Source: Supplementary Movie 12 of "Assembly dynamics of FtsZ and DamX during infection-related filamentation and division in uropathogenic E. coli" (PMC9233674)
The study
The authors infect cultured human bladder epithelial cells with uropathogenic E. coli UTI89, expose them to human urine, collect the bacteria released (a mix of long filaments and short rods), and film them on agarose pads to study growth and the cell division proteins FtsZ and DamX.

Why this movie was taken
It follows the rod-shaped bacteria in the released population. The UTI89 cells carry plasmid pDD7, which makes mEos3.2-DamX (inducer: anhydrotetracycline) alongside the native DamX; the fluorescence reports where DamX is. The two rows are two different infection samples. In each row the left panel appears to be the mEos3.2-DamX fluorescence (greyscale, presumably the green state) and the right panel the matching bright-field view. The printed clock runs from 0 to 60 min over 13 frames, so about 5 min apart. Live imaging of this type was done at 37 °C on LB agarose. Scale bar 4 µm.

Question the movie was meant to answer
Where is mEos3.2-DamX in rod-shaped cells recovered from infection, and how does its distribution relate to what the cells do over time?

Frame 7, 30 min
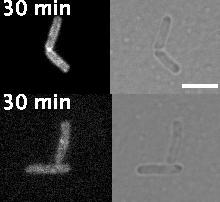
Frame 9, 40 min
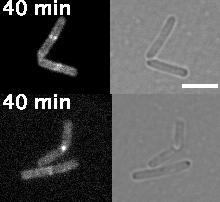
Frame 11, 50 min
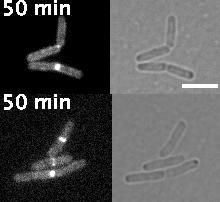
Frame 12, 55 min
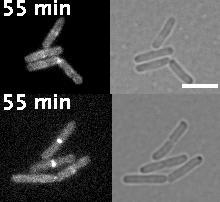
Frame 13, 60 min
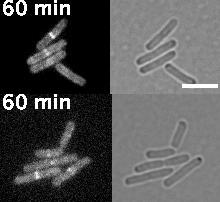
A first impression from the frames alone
A division cycle of about 15 min, shorter than the mass doubling time. Seen: the upright daughter's two offspring are apart at 45 min. One has a midcell DamX patch in that frame, a focus at 50-55 min, and is two hinged rods by 60 min. The other is deeply constricted at 60 min. My rough lengths for the first are about 3.5 µm at separation and under 6 µm at its own division, so it divides after about 1.6-fold growth and leaves rods near 3 µm. Cells here double in length in about 23 min, so this branch divides faster than it grows and gets shorter. Roughly, added length per cycle is 2-2.5 µm here, 3.5 µm in the mother and 6 µm in the delayed sister, a wide spread for a constant-added-length rule. Established: E. coli in rich medium overlaps replication rounds, and recovering filaments can divide faster than they double. Inference: these short rods may carry surplus division capacity or already segregated chromosomes from the infection stage, so normal-looking rods could also be resetting size.

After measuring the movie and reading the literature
Released bacteria shrink slightly by dividing early
One short bacterium released from infected cells completed a division cycle in about 15 to 20 minutes, and its relatives also started their next division marker a little sooner than they doubled in size, a mild shrinking much like the size recovery this paper already reports for bacteria coming from filaments.

What cannot be settled comes first: there is no growth-matched uninfected control, membrane dye or nucleoid marker, so neither cause nor any link to infection is tested.

Rod-shaped E. coli in rich medium should, on average, double in length per division. The first reader saw one granddaughter in the lower sample divide after about 15 min and 1.6-fold growth, and proposed surplus division capacity from infection.

The events are real. In the upright daughter, DamX appears at midcell at 30 min, is a bright band at 35, a focus at 40 and gone at 45. Its upper offspring repeats this at 45, 50, 55 and 60: 15 min, with >10 to <20 allowed by the frames. At matched DamX stages the offspring is about 20% shorter.

But 1.6-fold compares unequal stages. The parent is already hinged 51 degrees at 40 min, the offspring 64 degrees at 60. Hinge to hinge is 20 min and 1.98-fold, from 3.12 to 6.19 µm, leaving 3.16 and 3.03 µm rods: no shortening. By hinge, none of six cycles is shown to be 15 min, and the sister offspring needs at least 20. Loss of the DamX focus is not a strict division mark either, since DamX can stay at old septa.

A wider test, mother-to-daughter ring onset, went partly against dismissing this as one odd cell. Onset intervals are 15 min in 4 of 8 pairs, 20 in 3 and longer in 1, with daughters shorter at onset in 7 of 7, in both samples, whereas area doubles in 22.7 and 24.8 min. The result is threshold-sensitive, favours fast pairs because the film ends at 60 min, and pairs share mothers. Simulated ordinary variation gives at least one observed 15-min cycle in six 61-80% of the time, but under 20 min in only 31-38% of cycles. I therefore favour a mild size reset (about 60%) over ordinary variation (about 28%). An infection-derived store is unlikely (7%): the first cycles took 20-30 min, the quick one came later. Constant added length cannot be tested on one family.

The nearest paper is the source. Filament-derived newborns divide again in about 15 min and shorten from 4.83 to 3.11 µm over four generations; in mEos3.2-DamX filaments the second division follows the first by 15.58 min. SM6 shows one 15-18 min cycle; one uninfected SM10 rod takes about 25, and a few SM9 lineages 25-45 by eye at unmatched growth. What remains new is only the same mild trend in two families already rod-shaped when filmed, with unknown history. Many released and uninfected pDD7 rods at 1-min intervals would decide.

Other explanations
1. Ordinary variation plus unequal end points and 5-min sampling, about 28%. For: simulated adder (24-min doubling, assumed noise) gives <=15 min observed in 14-23% of cycles, at least one in six 61-80% of the time. Against: the same simulation puts only 31-38% of cycles under 20 min, whereas 7 of 8 onset pairs fall at or below 20 frames-min; the pairs are correlated and truncated, so this is not a formal test.
2. Surplus division capacity or pre-segregated chromosomes carried from infection, about 7%. For: no growth-matched control excludes it; the few uninfected lineages looked slower. Against: the first cycles were 20-30 min and the short one came a generation later; no nucleoid marker.
3. mEos3.2-DamX perturbing the cycle, about 3%: paper finds no effect on growth or length.
4. Imaging artefact, about 2%: clock is even, bands are 2.4-2.7 times the cell median.
Violation of constant added length: not supported. One family cannot test it; by hinge the additions are about 3.1 µm (Ua) and 5 µm (L), not 2-2.5 and 6.

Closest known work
PMC9233674 (source, opened): nearest. Same strain and recovery, ~15 min re-division and newborn shortening over four generations, but for rods tracked from filaments. Left as new: the same mild trend in two families that start the film as rods, whose earlier history is unknown (they may have pinched off filaments). PMC12407437 (opened, passages): division outpaces growth in UTI89 inside bladder cells; slow (mean 121 min) and coccoid. PMC6077223 (opened, passages): size and growth CV about 0.2 and 0.1-0.3, near-adder. PMC4680914 (opened, passages): interdivision time and birth size vary up to 30%. PMC6890467 (opened, passages): adder, slower media. PMC6217170: search result only. Ref. 31 on antibiotic filament recovery: seen only as cited.

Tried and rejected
My first reading, that only one cell was fast by chance, was weakened by the onset analysis. Half-maximum and halo lengths: unreliable for touching cells. SM9 segmentation for an uninfected growth rate: failed. SM13: too coarse. Constant-added-length test: too few related cells. Searches for reductive division after starvation or antibiotic filamentation: no closer match.

